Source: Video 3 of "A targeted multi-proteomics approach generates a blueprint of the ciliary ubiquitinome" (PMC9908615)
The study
The authors use proteomics in cultured mammalian cells to list proteins linked to ubiquitination at the primary cilium, then study one of them, the caveolae protein CAV1, in human RPE1 cells by live imaging and cilium measurements.

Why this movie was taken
It films the mutant in a comparison with cells carrying wild-type CAV1-eGFP. These RPE1 Flp-In cells stably express a lysine-less CAV1 that cannot be normally ubiquitinated, fused to eGFP (green), and RAB8A-mCherry (red), used to mark the cilium. Cells were serum-starved to induce cilia and imaged live by spinning disc confocal microscopy with a 100x objective. The large upper panel is the merge; lower left is the red channel alone, lower right the green channel alone. Frames are 10 s apart; the printed clock (min:s) runs from 00:00 to 10:10. Scale bar 5 µm. The frames carry no genotype label; the genotype comes from the matching video number.

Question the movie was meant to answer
Where is the mutant CAV1 relative to the cilium, and does its distribution change over time?

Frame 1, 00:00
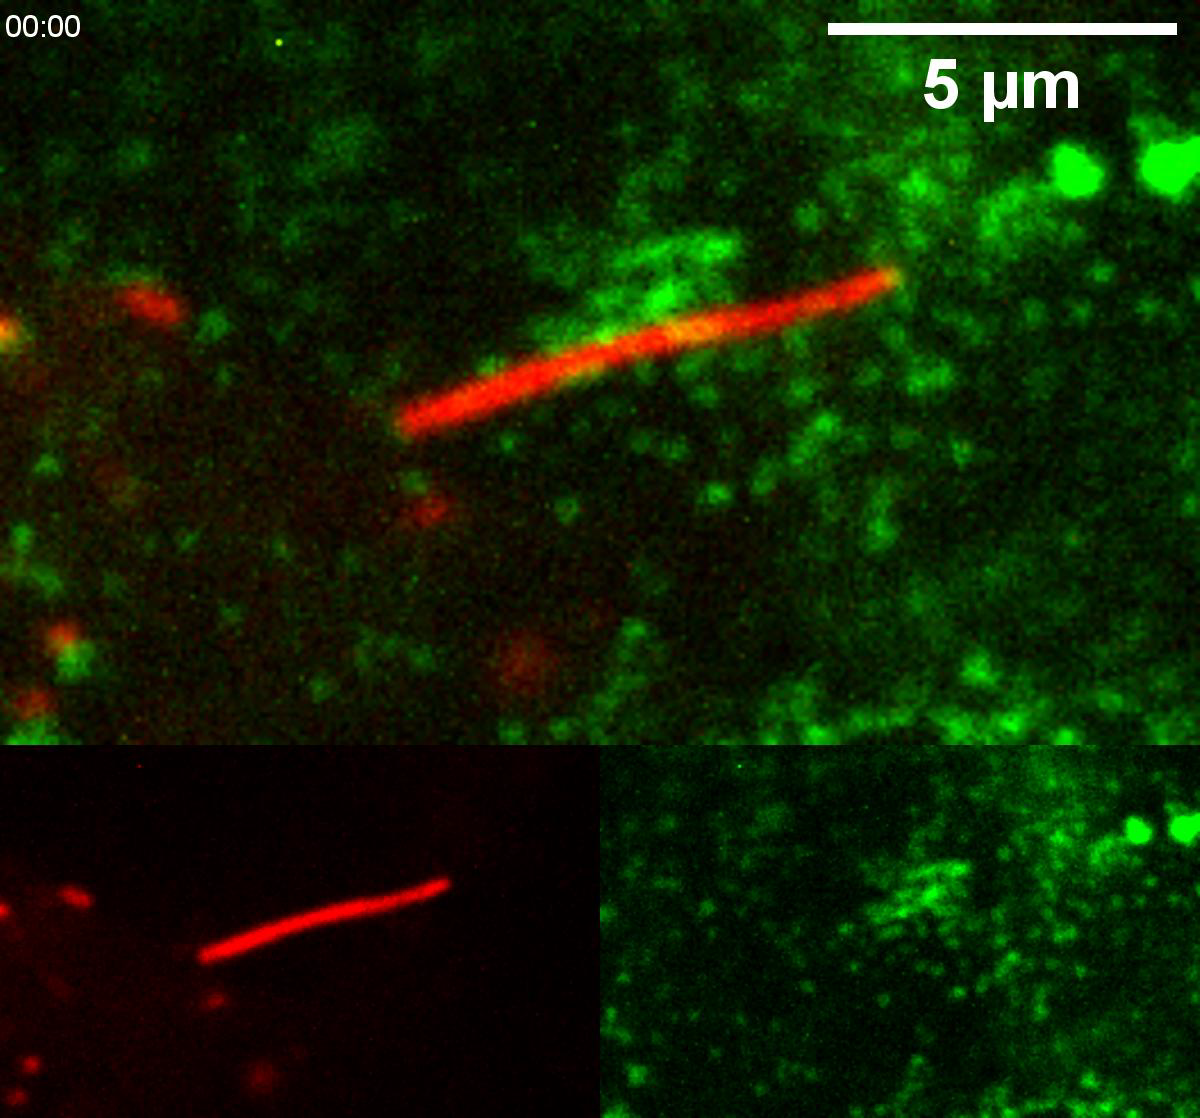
This serum-starved RPE1 cell has left the cell cycle and built a primary cilium, a microtubule-cored antenna that grows from a basal body and is sheathed in its own specialised membrane. RAB8A, a GTPase that helps deliver membrane to the growing cilium, fills this one along its whole length of about 7 µm, and also marks a few small bodies nearby, probably transport carriers or endosomes.

CAV1 inserts into membranes as oligomers and, with cavins, shapes caveolae. In other work, ubiquitination of its lysines helps direct it to endosomes and lysosomes. The lysine-less mutant cannot be normally tagged, so the movie asks whether it still takes up a particular place near the cilium and whether it moves.

At the start, mutant CAV1 does not fill the cilium as RAB8A does. It sits in many dim puncta, probably caveolae or small carriers, in a denser streaky patch against the mid-shaft, and in two very bright bodies beyond one ciliary end, possibly endosomes or large aggregates. Signals overlap along part of the shaft and faintly at that end, but this could be CAV1 in membrane just above or below, since light microscopy cannot separate them. Nothing here marks the basal body, so base and tip remain unassigned.

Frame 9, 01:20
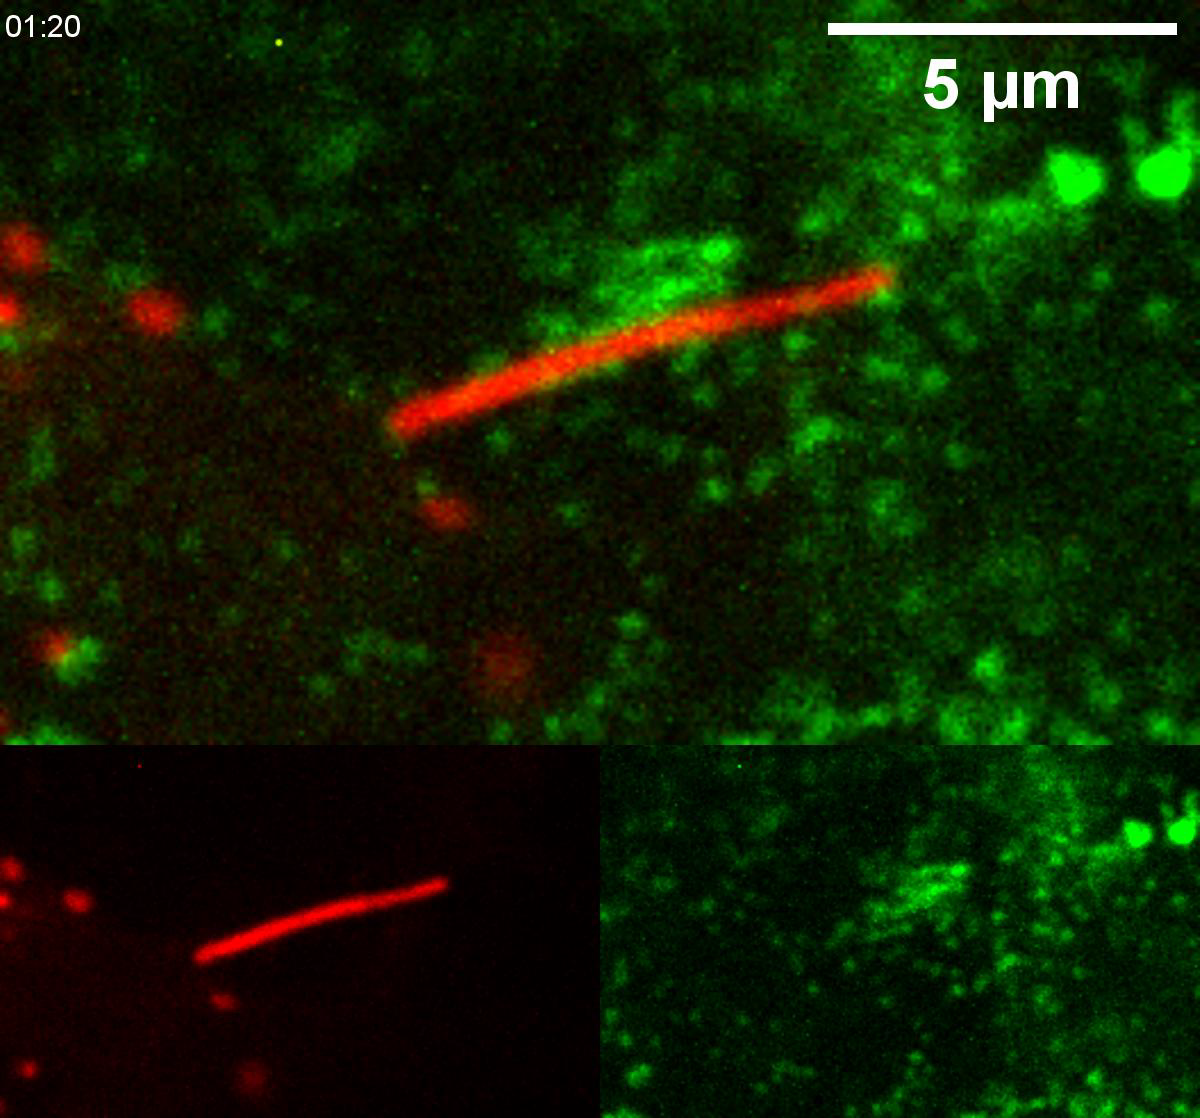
Mutant CAV1 mostly holds its place over these 80 s. The dense patch stays against the same stretch of the shaft, with only its streaks rearranging, and many puncta beside the cilium can be recognised again with only small shifts. In other cells, surface caveolae are often held nearly still, while motor-driven carriers can cross microns in seconds. Most of these puncta therefore behave more like caveolae or tethered vesicles, although 10 s sampling could miss fast carriers. The two large CAV1 bodies also persist, shifting only slightly.

The cilium keeps its length and gentle curve, and CAV1 still does not spread along it as RAB8A does. RAB8A's pool outside the cilium is livelier: one body has entered at the edge of the field away from the CAV1 bodies, and an elongated one nearby has rounded up, as mobile endosomes might. One RAB8A body remains beside a CAV1 spot throughout, possibly as touching organelles or separate domains of one endosome.

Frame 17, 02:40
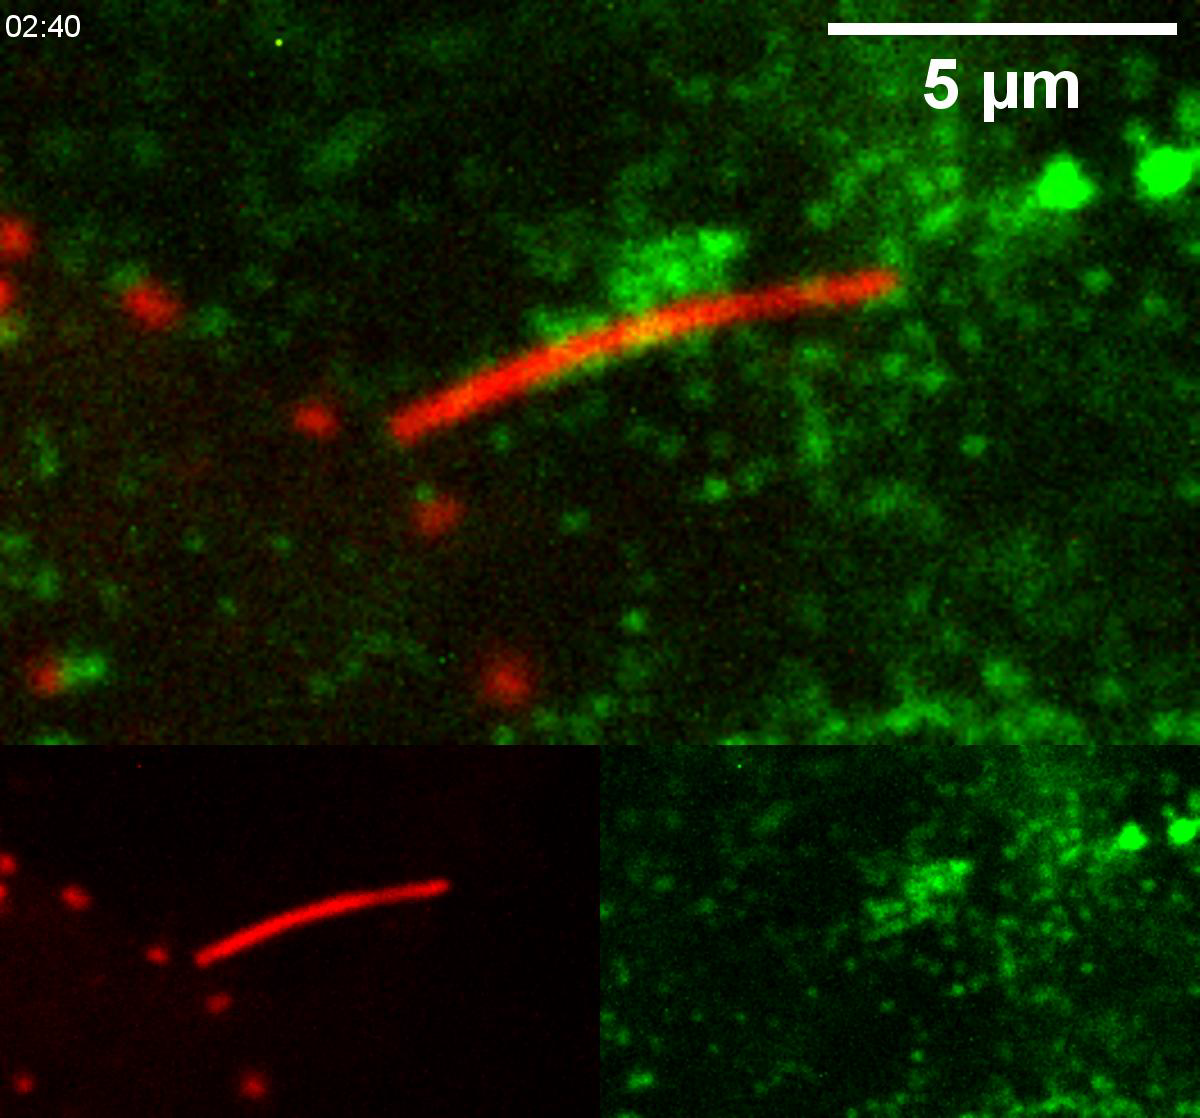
The RAB8A pool is trafficking near the cilium while mutant CAV1 largely stays put. At 01:40 the RAB8A body lying beyond the ciliary end farther from the bright CAV1 bodies sends out a short tail toward the cilium. By 01:50 the tail is gone and a separate compact RAB8A body, with no obvious CAV1, lies along the same line about 1.8 µm from that end. A carrier most likely budded from this endosome; in other work RAB8A sits on small vesicles and membrane tubules in RPE cells (PMC11980590). It covers about 1.4 µm in that 10 s, which fits a motor-driven run, then reaches about 1.2 µm from the cilium and lingers there as if tethered, without visibly fusing. RAB8A carriers are known to gather near the ciliary base, so this end could be the base, but one approach cannot establish that.

The CAV1 patch stays beside the mid-shaft as its streaks blur into a more compact mass, and the nearer bright body shifts only about 0.2 µm. The shaft bows slightly more without a clear length change, and CAV1 still does not fill it. In the RAB8A-CAV1 pair, the RAB8A part drops about 0.35 µm within the last 10 s while the CAV1 part barely moves, roughly doubling their separation although they still adjoin. That fits two touching organelles better than one endosome moving as a unit.

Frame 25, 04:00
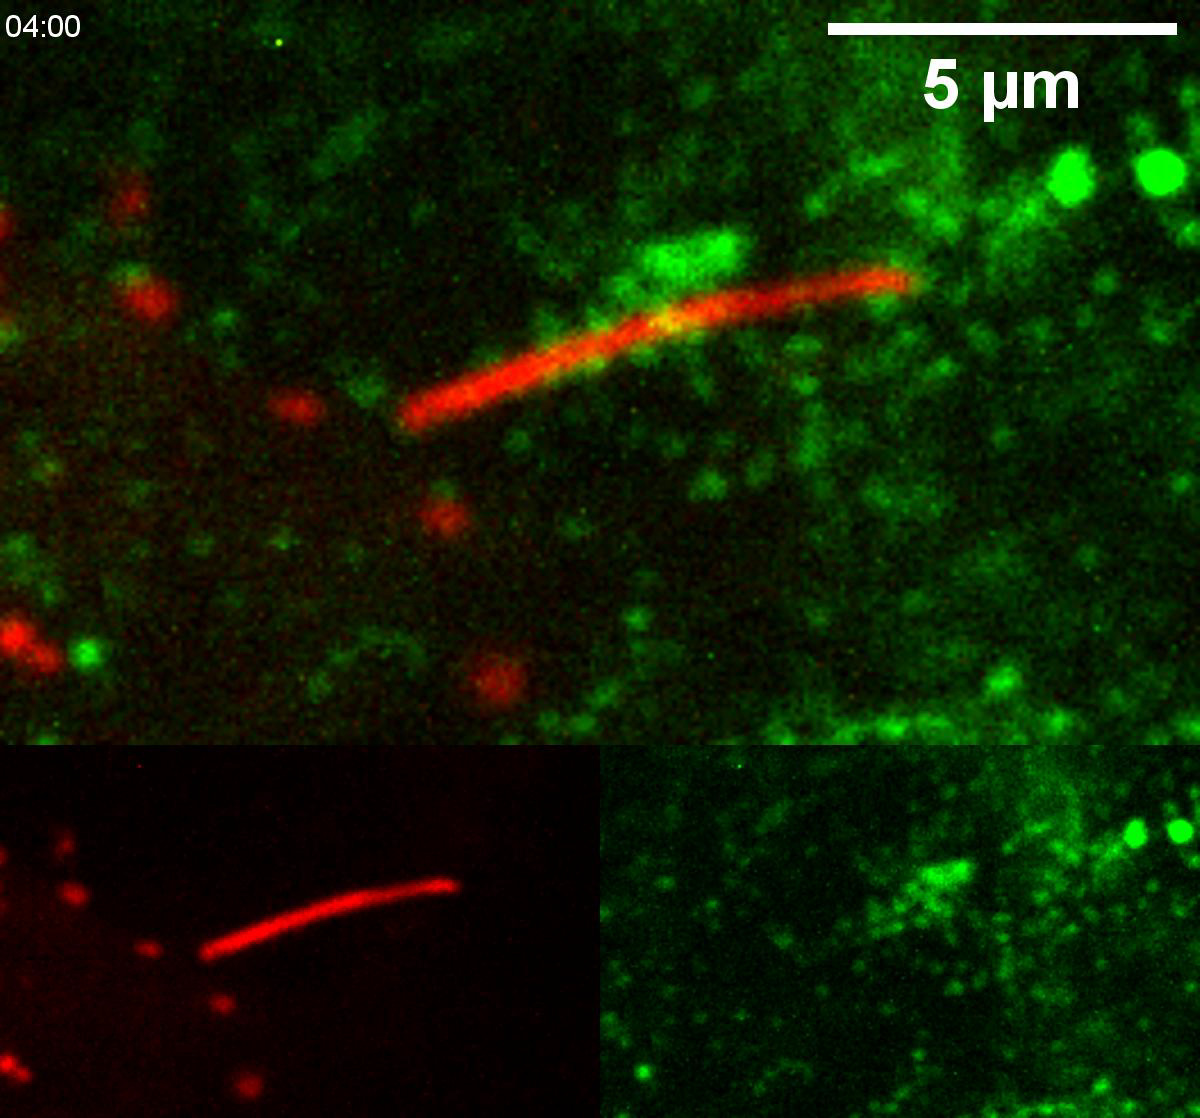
RAB8A membranes keep trafficking without visibly adding to the cilium. The carrier that paused near the ciliary end stretches from a round spot and backs off, from about 1.1 to 1.5 µm, partly because the shaft shifts slightly the other way. That fits loose tethering or a passing endosome better than imminent docking. Another RAB8A body joins the RAB8A-CAV1 pair by 03:10 and stays beside its RAB8A part. By 03:50 the pair's CAV1 part has rounded up and a narrow gap has opened. This could be a pinched-off or retracted endosomal domain, or simply rotation.

The mutant CAV1 patch stays at the same stretch of shaft while contracting into a more compact bar, as its streaks on the side away from the bright CAV1 bodies fade. A small CAV1 focus overlapping the shaft brightens and moves about 0.3 µm toward those bodies. The cilium straightens and slides about 0.2 µm lengthwise in the same direction, mostly after 03:30, and the patch's centre shifts by a similar amount while the surrounding puncta hardly move. Patch and shaft could therefore be mechanically linked, for instance through a membrane pocket around the cilium, but the fading streaks alone could also move the patch's centre, so this does not settle whether they are attached.

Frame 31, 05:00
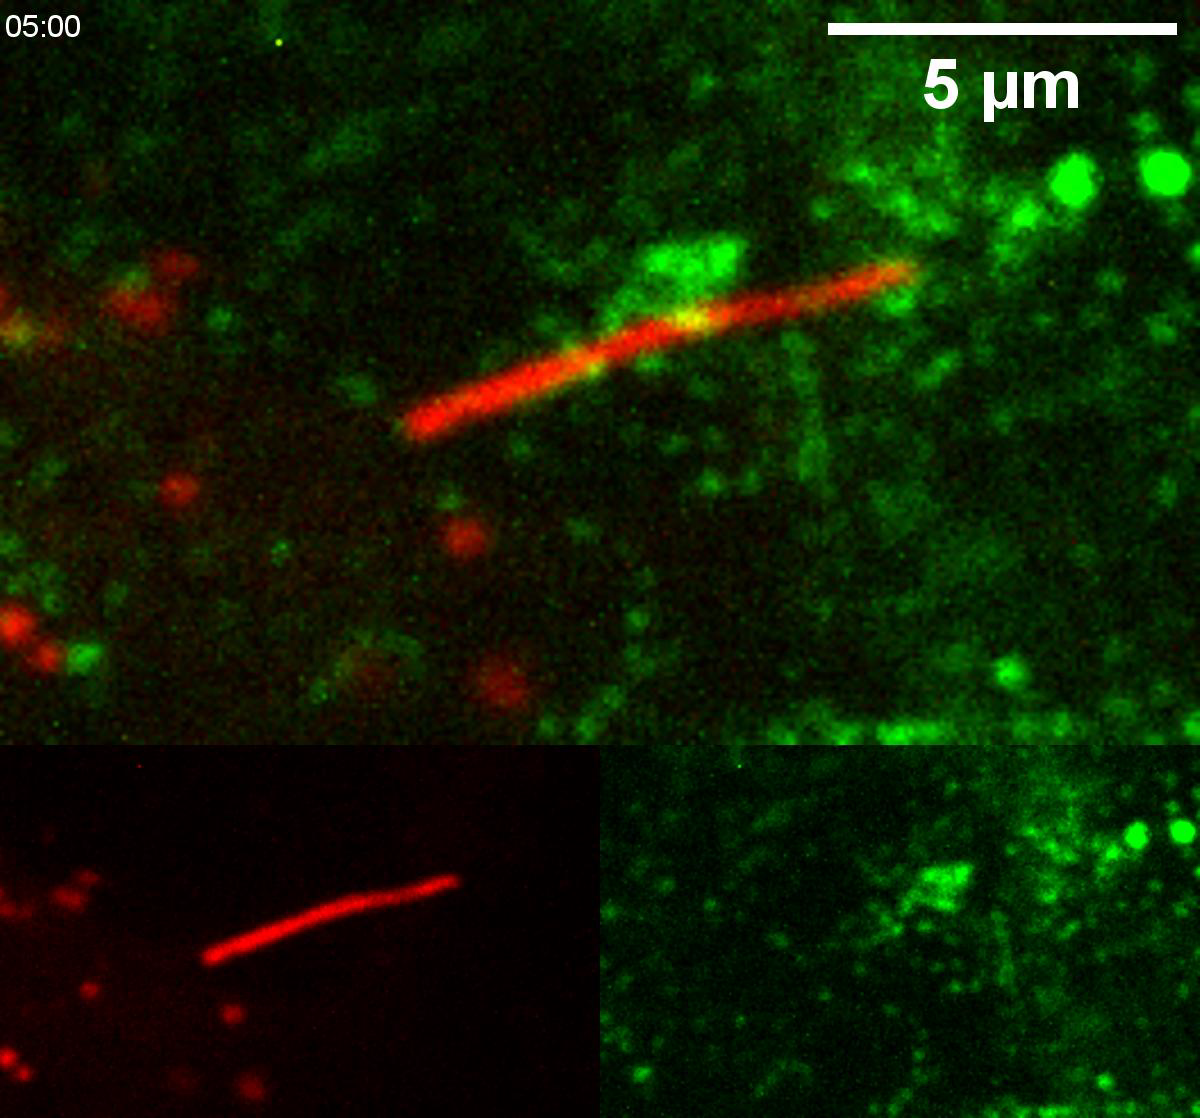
RAB8A traffic now moves away from the ciliary end. The carrier that had backed off is, most likely, the same body found about 2.4 µm further out at 04:10. Covering that distance within 10 s means at least 0.2 µm/s and fits a motor-driven run on microtubules. It then only wanders, ending about 3.4 µm from the cilium, so it was probably a passing endosome, or a carrier that never docked. Another RAB8A body briefly stretches, then meets a RAB8A body capped with CAV1. They lie side by side by 05:00, with no clear fusion.

Mutant CAV1 keeps its overall layout but rearranges at the shaft. The two bright bodies barely shift and the patch stays beside the mid-shaft, yet the small CAV1 focus overlapping the shaft brightens and creeps about 0.4 µm toward the bright bodies while the ciliary ends move little. At roughly 7 nm/s this is far slower than motor-driven transport, so it is probably a membrane fold or caveolar cluster shifting over the cilium rather than cargo carried inside it. CAV1 under the end nearer the bright bodies also strengthens. The shaft tilts by only about 0.1 µm at each end, without visible lengthening or filling with CAV1.

In the earlier RAB8A-CAV1 pair, the gap has closed again, favouring rotation or loose contact over the pinched-off domain I suggested.

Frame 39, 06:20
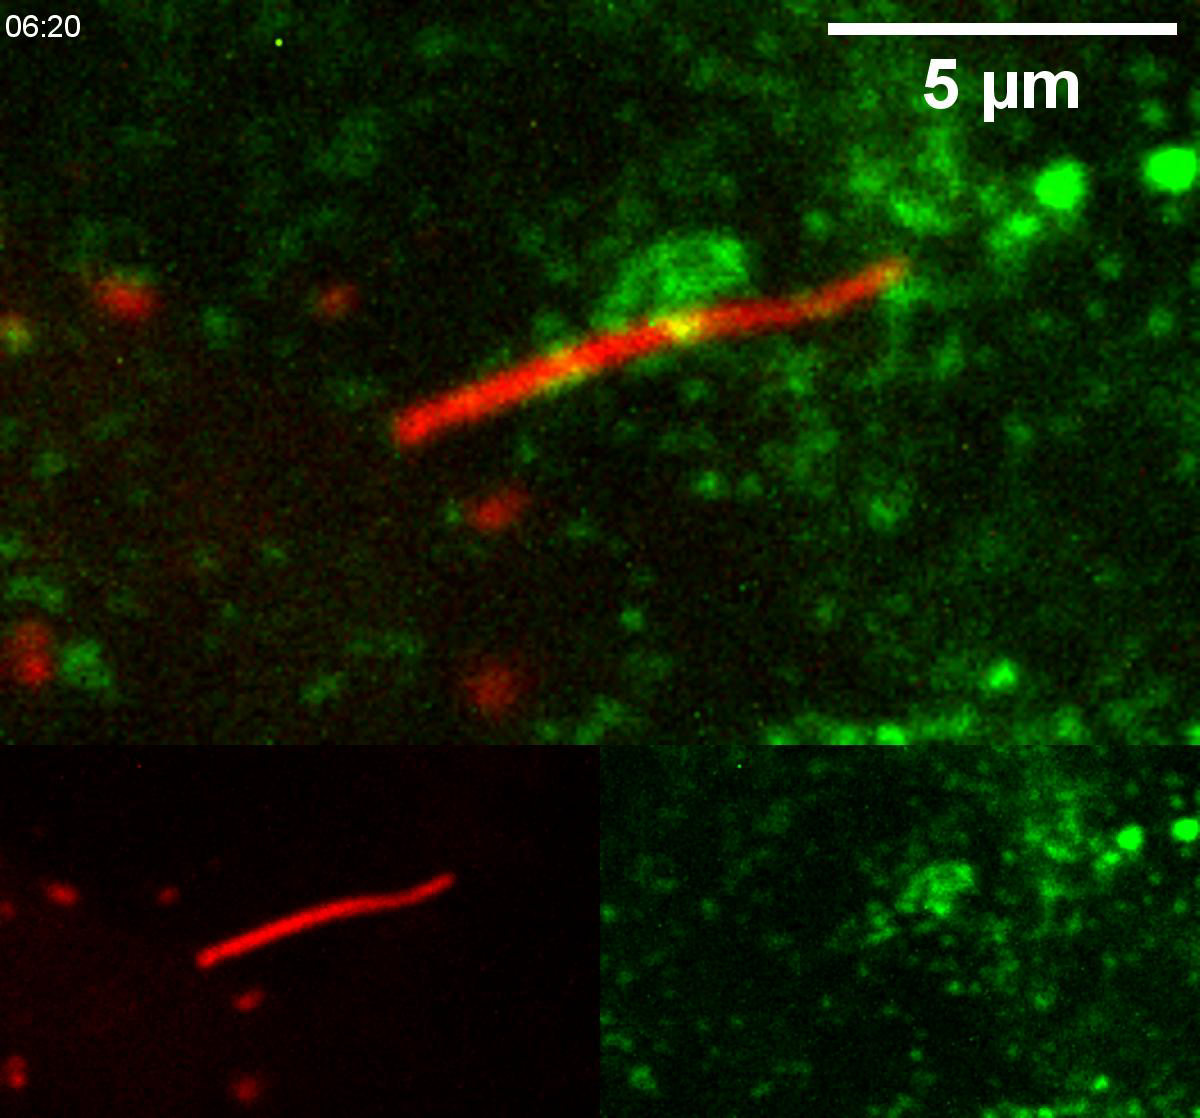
RAB8A carriers make brief contacts and part again, while mutant CAV1 mostly stays put. The RAB8A body that had met the CAV1-capped one leaves within 10 s. Probably the same body then sits about 2 µm nearer the cilium, a motor-like jump of at least 0.2 µm/s, and hovers about 2 µm from the ciliary end without docking. Below that end, another RAB8A body slides across a nearly stationary CAV1 spot between 05:30 and 06:10, so their overlap was more likely passing contact or crossing at different depths than shared cargo. The earlier retreating carrier drifts to about 5 µm away before its identity is lost. An elongated RAB8A membrane appears at 05:40, likely moves to the capped body, and is gone by 06:20.

The CAV1 patch keeps its place but opens into an arch with a dimmer centre, perhaps a folded membrane or vesicles around a gap. The CAV1 focus that had crept along the shaft stops and stays bright, and a second short overlap emerges about 1.7 µm from it, away from the bright bodies, from about 05:40. CAV1 thus meets the shaft at discrete points rather than along it, as touching membrane would. The cilium bends more sharply beyond the patch, without clear growth or CAV1 filling, showing that the shaft can flex while the patch stays in place.

